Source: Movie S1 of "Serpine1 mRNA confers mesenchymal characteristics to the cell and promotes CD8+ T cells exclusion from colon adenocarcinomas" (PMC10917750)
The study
The authors work with NMuMG cells, a non-transformed mouse mammary gland epithelial line, and ask whether the Serpine1 messenger RNA has effects on cells separate from those of the protein it encodes. They made stable lines with lentivirus: a control (RelControl), one overexpressing normal Serpine1 (Serpine1wt), and one overexpressing Serpine1 with four ATG codons mutated to prevent translation (Serpine1ATG*).

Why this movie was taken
It is a wound-healing assay comparing the three lines. Cells were grown around a culture insert, which was removed to leave a cell-free gap of about 400 µm. Greyscale transmitted-light time-lapse; no fluorescent marker. Three panels are stacked vertically, one line each. The middle and bottom panels carry labels beginning "Serpine1"; the top is presumably RelControl. Which Serpine1 line is in the middle and which at the bottom is not certain (the caption lists ATG* before wt). A small clock in each panel appears to run from 0 to about 21 h; the figure legend says 10 min between images, the methods 20 min. No scale bar.

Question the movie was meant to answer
How do the cells at the gap edges behave over time in each line, and do the three lines differ?

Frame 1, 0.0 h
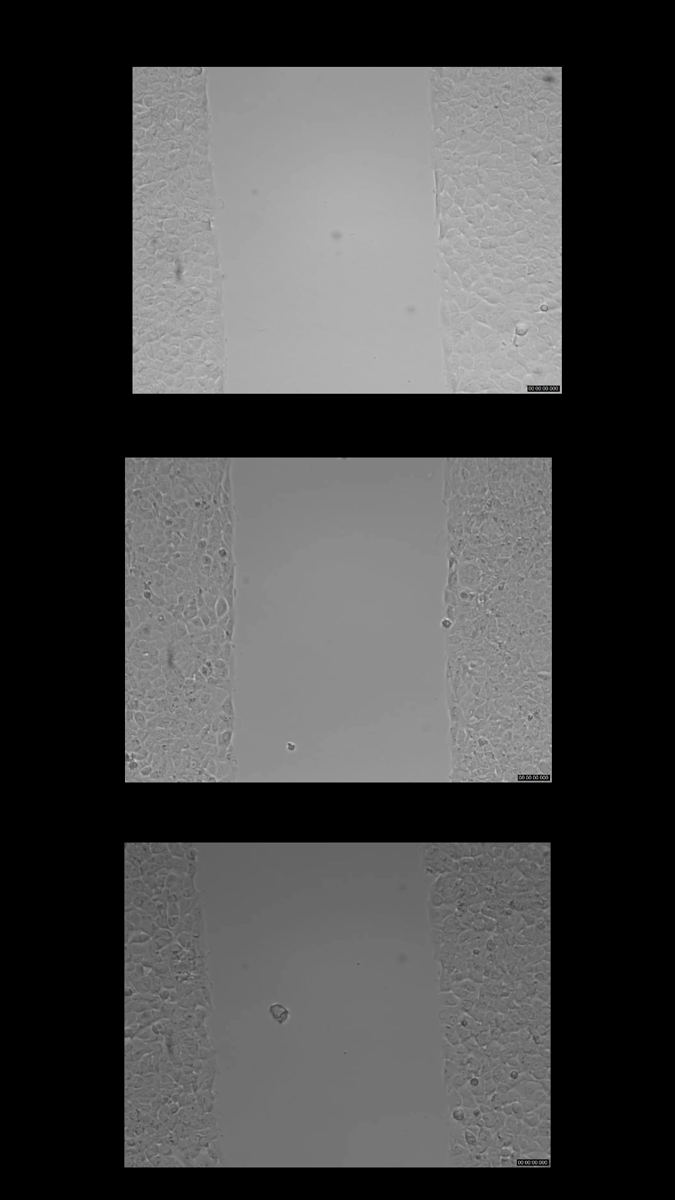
Each panel shows two sheets of NMuMG mammary epithelial cells facing a cell-free strip. Inside such sheets, cadherin junctions hold neighbours together and crowding restrains movement. Known from other epithelia, edge cells that lose neighbours on one side activate Rac there, extend lamellipodia, grip the substrate through integrins and pull on the cells behind through their junctions. Spreading and division can also help fill the space.

Serpine1 encodes PAI-1, a secreted inhibitor of the plasminogen activators uPA and tPA that also binds vitronectin and so can alter adhesion and migration. The ATG mutant should make the mRNA without the protein: if its cells behave like the wild-type overexpressors and unlike control, the RNA itself is implicated.

At 0 h the edge cells have barely responded. All three fronts are still nearly straight, as the insert left them, with no broad lamellipodia or leader cells. The cells in the presumed control sheet are flat, polygonal and closely packed, as in an intact epithelium. Both Serpine1 sheets are also confluent but carry more rounded cells, perhaps dividing, dying or loosely attached. The gaps start at similar widths, so later differences should mainly reflect how the cells advance.

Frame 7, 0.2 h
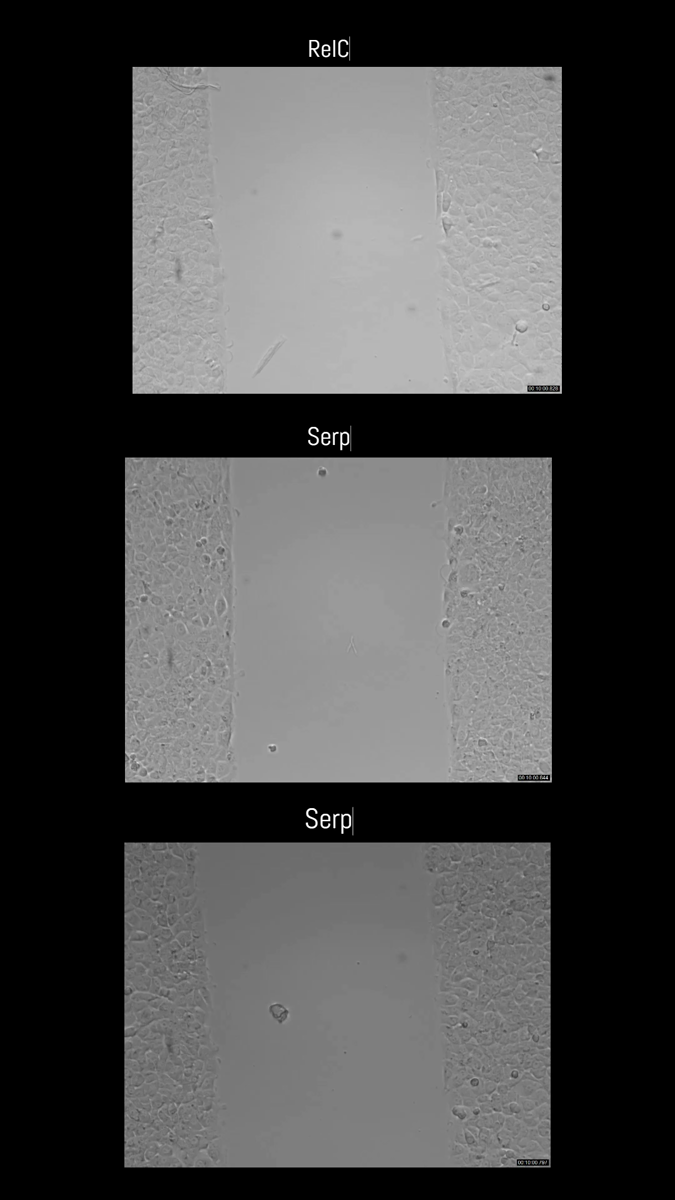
Edge cells are already sending out their first lamellipodia ten minutes into the movie. In RelControl and in the middle line, small curved outlines a few micrometres deep now stand just outside the borders where only scattered, faint ones were visible at 0 h. Each belongs to a single cell's open side, which suits actin-driven protrusion better than a focus change. In the bottom line such outlines are still hard to make out. All three fronts otherwise hold the positions the insert left. In other epithelia, Rac-driven protrusion can begin within minutes, while the sheet follows later, once new adhesions carry force and pull builds up through the junctions.

In the middle line, a small body in the gap shifts and another appears, so these are probably loose cells or fragments carried by the medium, not migrating cells. The rounded cell on that line's edge stays round, which does not yet separate division from death or detachment.

The emerging label supports the top sheet being RelControl. No difference in migration between lines is visible yet.

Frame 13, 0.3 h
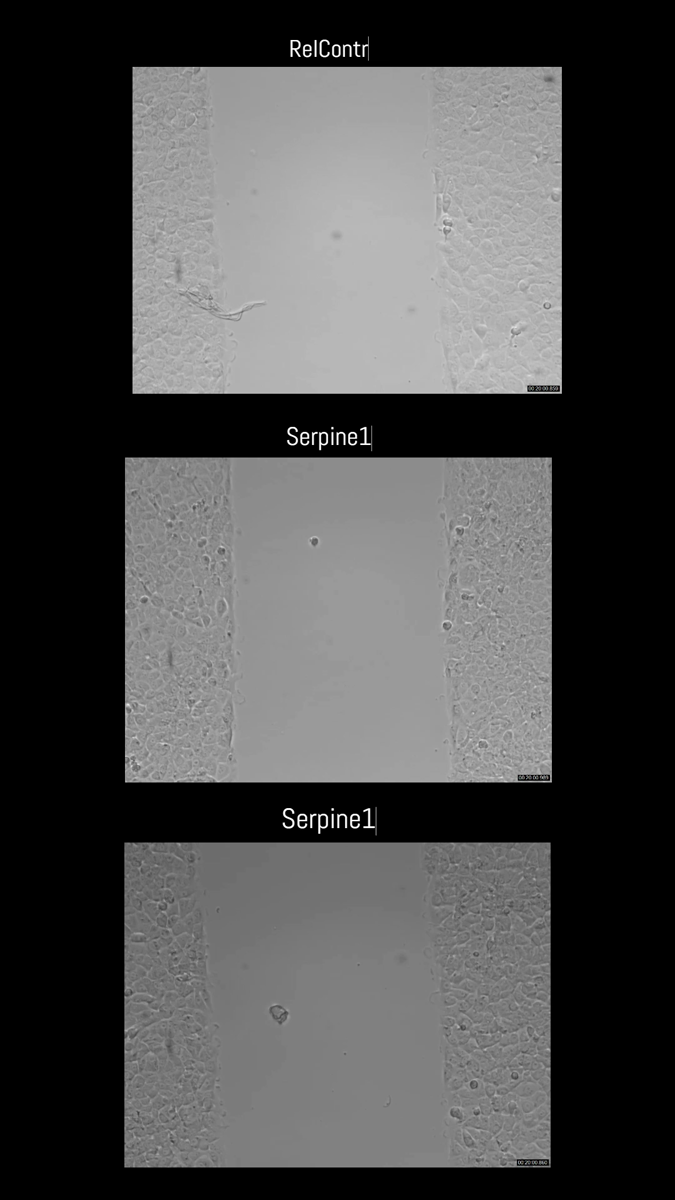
Edge cells in all three lines are now protruding. RelControl carries several rounded lamellipodia along one border, the middle line keeps thin curved ones beside its edge cells, and the bottom Serpine1 line shows small curved outlines ahead of cell bodies that have not moved. This is how lamellipodia look when actin, probably driven by Rac at the neighbour-free side, pushes membrane out before new adhesions can pull the body and the cells behind it. Outlines persist from the previous image in the first two lines, so no line has started clearly ahead of the others.

One RelControl edge cell is dividing. The flat, elongated cell seen at 0 h had contracted into a dark angular body by 0.2 h and is now two compact bodies side by side, as expected when a cell rounds up and splits. In the bottom line, a round cell near one border has become two-lobed, perhaps also in division. The round cell at the middle line's edge is unchanged, while a separate loose body in its gap has shifted or been replaced, consistent with drift rather than crawling.

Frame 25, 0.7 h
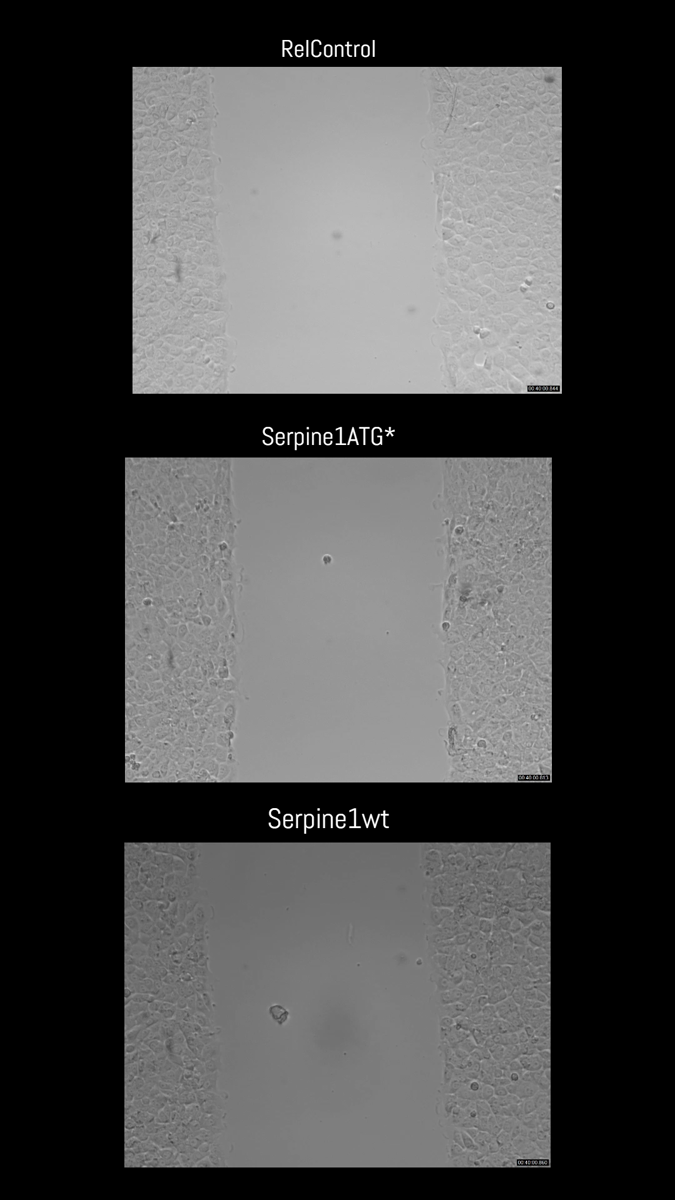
Edge cells in all three lines are testing the open substrate with small lamellipodia. In the middle line, now labelled Serpine1ATG*, thin scalloped outlines change shape between images ten minutes apart and one cell briefly extends a narrow, stalked process. RelControl has distinct curved lamellipodia, and the bottom line, now labelled Serpine1wt, shows thin ones too. Such turnover is expected when actin pushes membrane out and poorly anchored parts fold back. The gaps have narrowed by only a few percent, so new adhesions are barely carrying the monolayers forward, and protrusion has started at a similar time in each line.

The two daughters at RelControl's edge flatten back into the sheet by 0.7 h, about half an hour after the cell divided. The two-lobed wt cell likewise becomes two bodies that flatten, so it probably divided as well.

The rounded ATG* edge cell briefly shows a pale bulge toward the gap at 0.5 h, then looks round again. A bleb or a neighbour's lamellipodium could explain this; it has not visibly divided or spread. The single body in the gap stays compact as it shifts, so it is still best read as a loose cell.

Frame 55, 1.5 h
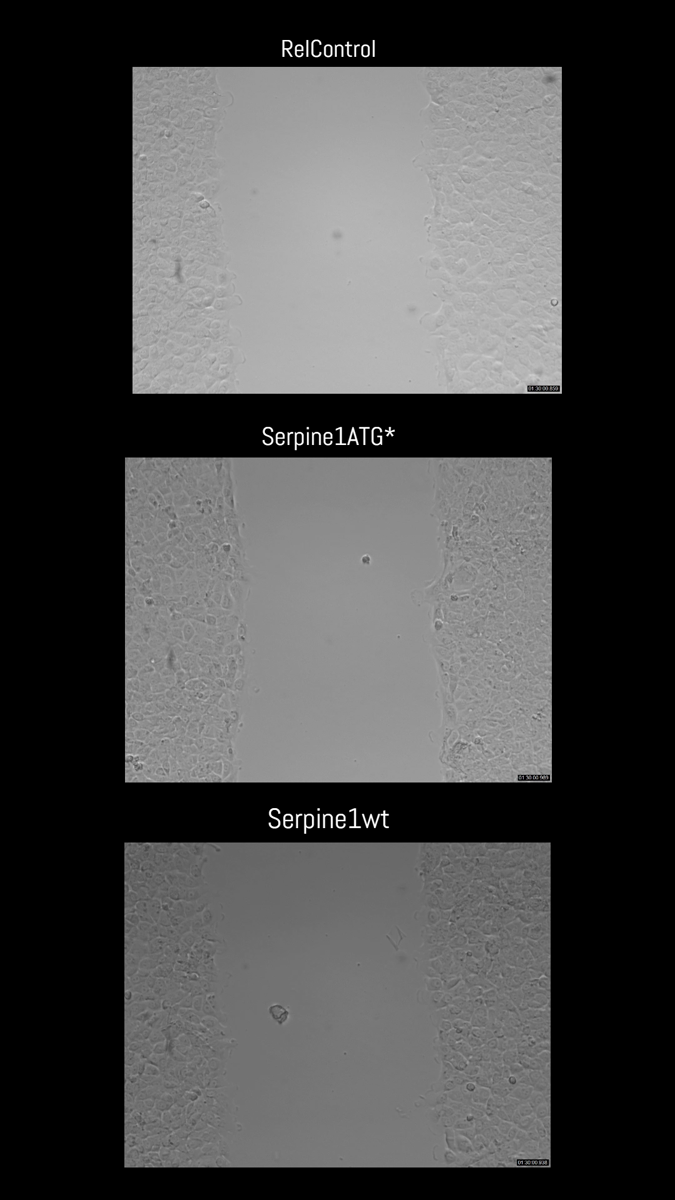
Edge cells in all three lines have moved from tentative probing to sustained protrusion, and the sheets are starting to follow. RelControl's once straight borders are now scalloped by broad, rounded lamellipodia. In Serpine1ATG\*, one cell beside the rounded edge cell has spread into a larger, pointed fan, a possible early leader. In Serpine1wt, thin crescents persist over successive images, so its cells are protruding in the same way.

Persistence suggests that new integrin adhesions now anchor the actin-driven membrane, which earlier folded back. Each border has advanced by about one cell width, near 17 µm if the gap began at 400 µm, and every gap has lost about a tenth of its width. Cells a few rows back already creep gapward, more slowly than those at the front, as expected if edge cells have begun to pull on their neighbours.

The rounded ATG\* cell shifted slightly toward the gap with its border, so it is probably attached and carried along, while the loose round body in that gap stays free. One fan is too little to separate the lines.

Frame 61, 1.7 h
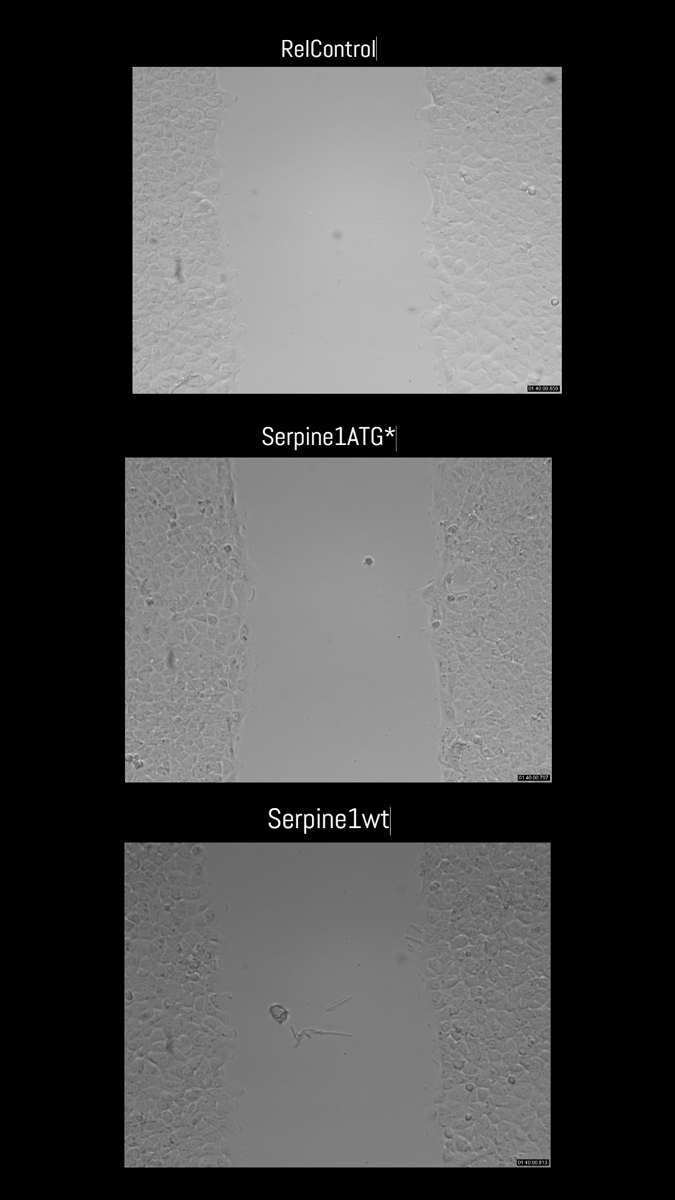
The edge cells are still in the spreading phase: lamellipodia keep remodelling while the sheets barely advance, as expected over ten minutes by the movie's clock. In Serpine1ATG\*, the fan beside the rounded cell persists, and its base now looks denser behind a thin rim. Its cell body may be moving into the area the lamellipodium claimed, which would need adhesions firm enough for actomyosin to pull against, though this is a guess from one cell. A thin curved lamellipodium also stands out on the opposite border. RelControl keeps its broad scallops, with individual outlines changing, so protrusion and retraction continue side by side.

In Serpine1wt, small crescents remain along the border. The straight rods now in its gap are probably fibres or crystals: they appear or shift too quickly for crawling epithelial cells, and those touching the edge should not be taken for filopodia.

No line has clearly pulled ahead.

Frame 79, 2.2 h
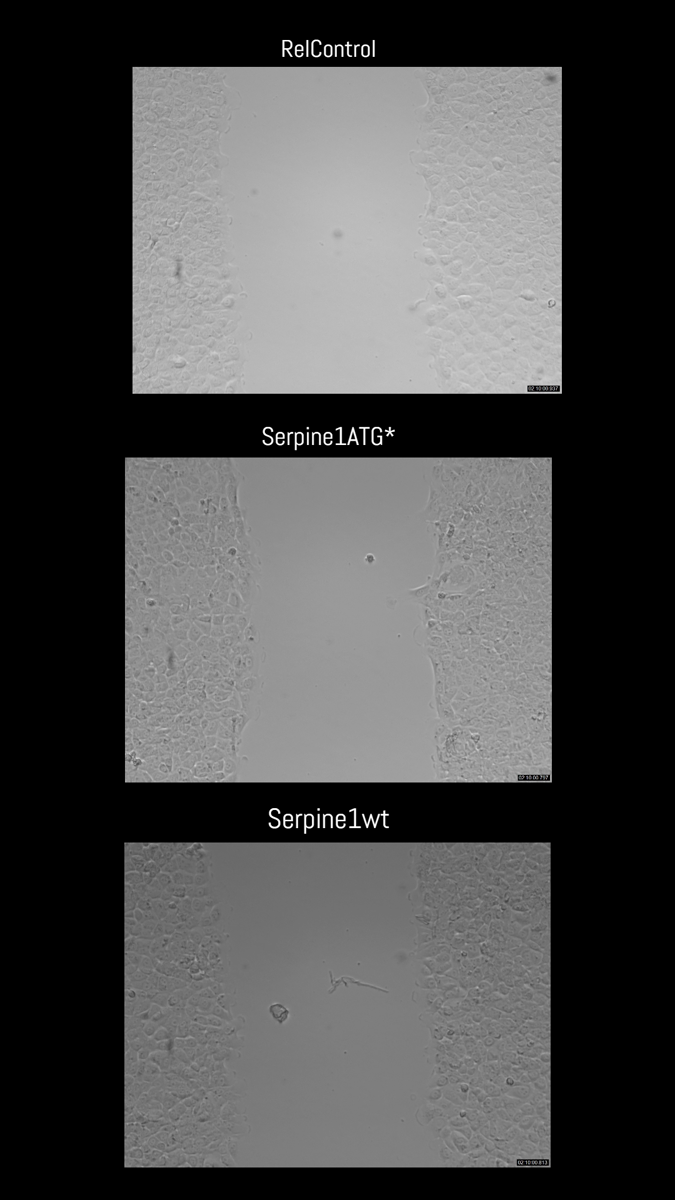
The possible leader cell in Serpine1ATG\* is now stretching its body into the gap. Its broad fan narrows into a pointed extension that lengthens over the half hour, probably because adhesions near the front hold while actomyosin pulls the cell forward and its neighbours hold its rear. A faint crescent runs ahead of the tip, likely the ruffling rim of a lamella too thin to see in between. It has nearly faded by the end, so that outermost membrane may be folding back.

The neighbouring rounded cell has become less conspicuous as a broad, curved lamellipodium appears just beside it. It may be flattening, or an adjacent cell may be spreading around it; no division is visible. Beyond it the border is smooth and concave, suggesting tension along the edge, perhaps from an actin cable.

The whole sheets are now moving too. RelControl and Serpine1wt keep small, changing protrusions while their fronts advance, and cells behind the front move the same way more slowly. Each gap is about 12 to 15% narrower than at the start, so the lines are still indistinguishable and one stretched cell does not make ATG\* faster. A few pale, domed cells near RelControl's edges may be rounding for mitosis, but this is unconfirmed.

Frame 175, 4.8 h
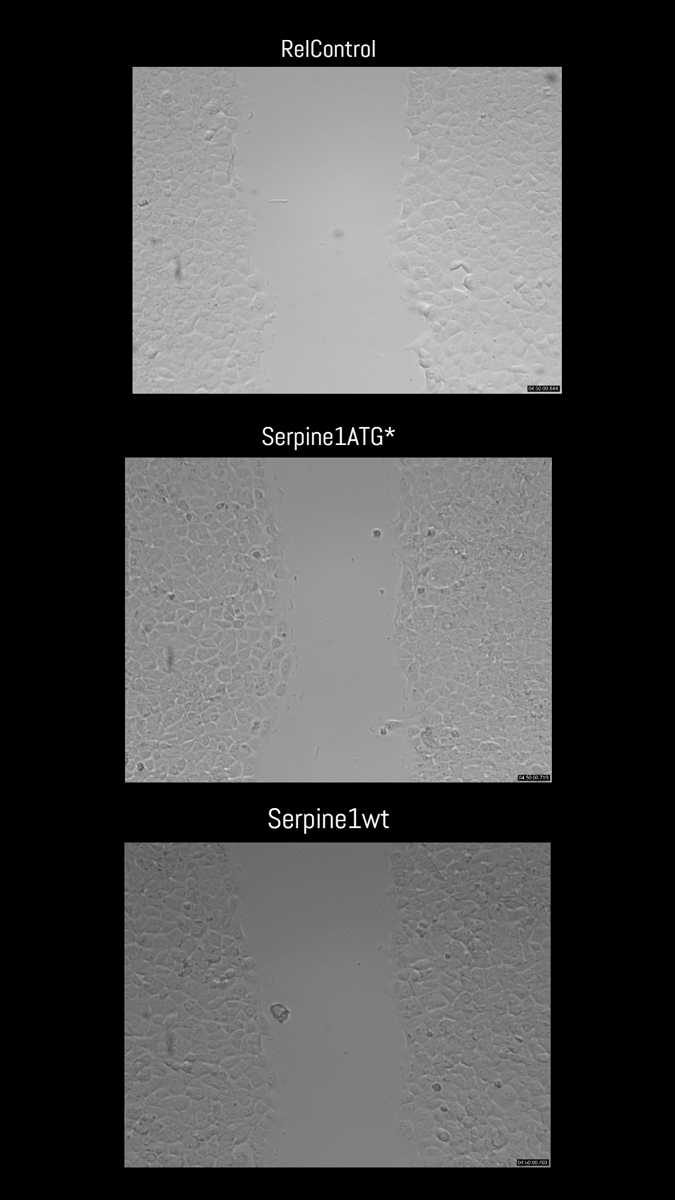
All three sheets are now migrating collectively, and their speeds have begun to separate. Since 2.2 h, RelControl's gap has lost about a quarter of its width, Serpine1wt's about 30% and Serpine1ATG\*'s nearly 40%, or roughly 15, 20 and 24 µm/h per front if the gap began at 400 µm. ATG\* began slightly narrower, but its front is also faster.

Movement spreads backward in every line: front cells go fastest and those several rows behind at a third to a half of that. In wt, a rounded body near the border travels gapward throughout, while one about 90 µm deeper barely moves until about 4 h, then follows. This is expected when advancing cells pull on followers through junctions and relieve crowding.

The ATG\* pointed cell was a transient leader. Its fan collapses by 2.7 h into thin tethers, one with a knobbed tip that stays anchored ahead while neighbours fill the border, then separates as a small remnant by 4.5 h.

Border cells also divide. In RelControl, three flattened or protruding cells round up and appear as pairs at 4.0 to 4.7 h, then flatten within about half an hour; wt edge cells do the same near 2.8 and 3.8 h. Proliferation therefore adds cells while the front moves.

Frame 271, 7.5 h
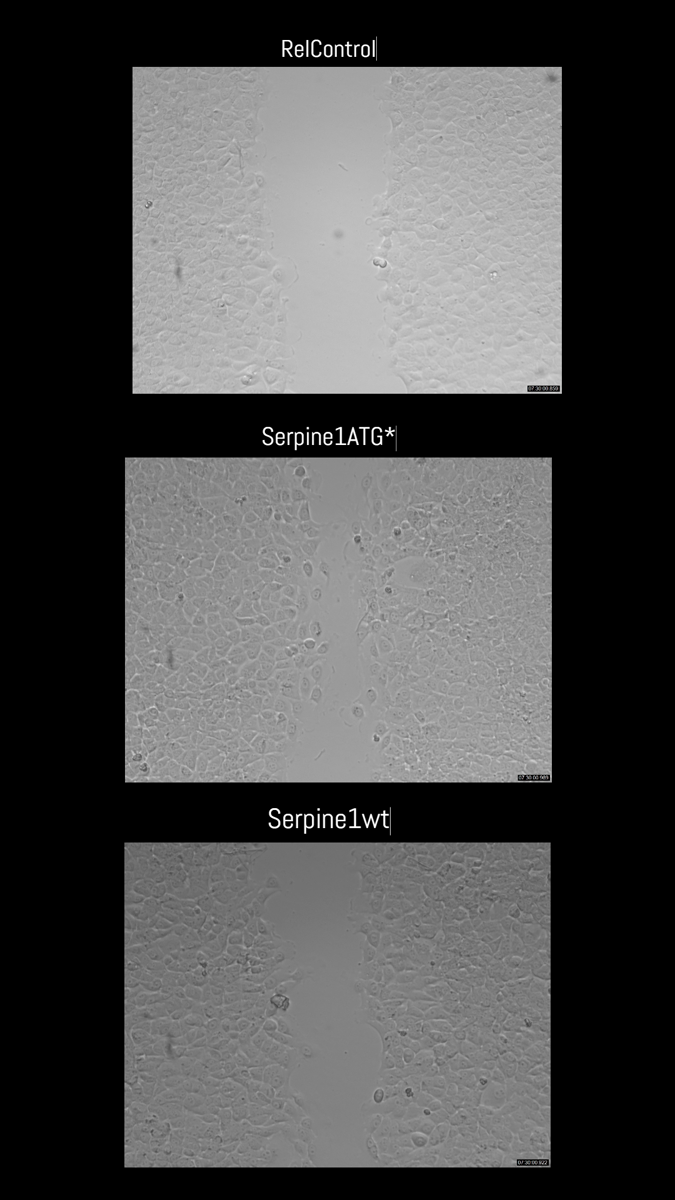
Collective migration continues in all three lines, and their difference in speed persists. Serpine1ATG\* closed most over this interval, losing about two thirds of its remaining gap; Serpine1wt lost about 45% and RelControl a little over a quarter. ATG\*'s small head start cannot explain its lead. Faster closure in both Serpine1 lines would fit an RNA effect, but this is one field per line.

The fronts also differ. RelControl's nuclei stay close behind compact lamellipodia. In ATG\*, compact cell bodies stand apart at the edge, but lamellae so thin that they are barely visible extend around and ahead of them, so the cells are probably strongly spread rather than detached. In wt, edge cells extend pointed protrusions between concave stretches, and cells several rows deep elongate toward the gap.

Pull is also visible inside the ATG\* sheet. A very large, flat cell with a granular centre, just behind one border from the start, rides forward with its neighbours and stretches gapward to about 100 µm, twice its initial length.

RelControl border cells keep dividing, with rounded cells becoming pairs near 6.0, 6.5, 7.0 and 7.5 h, and a wt cell does so by 6.5 h. The wt sheet reaches a nearly stationary angular body in the gap by about 6 h, confirming advance over the substrate.

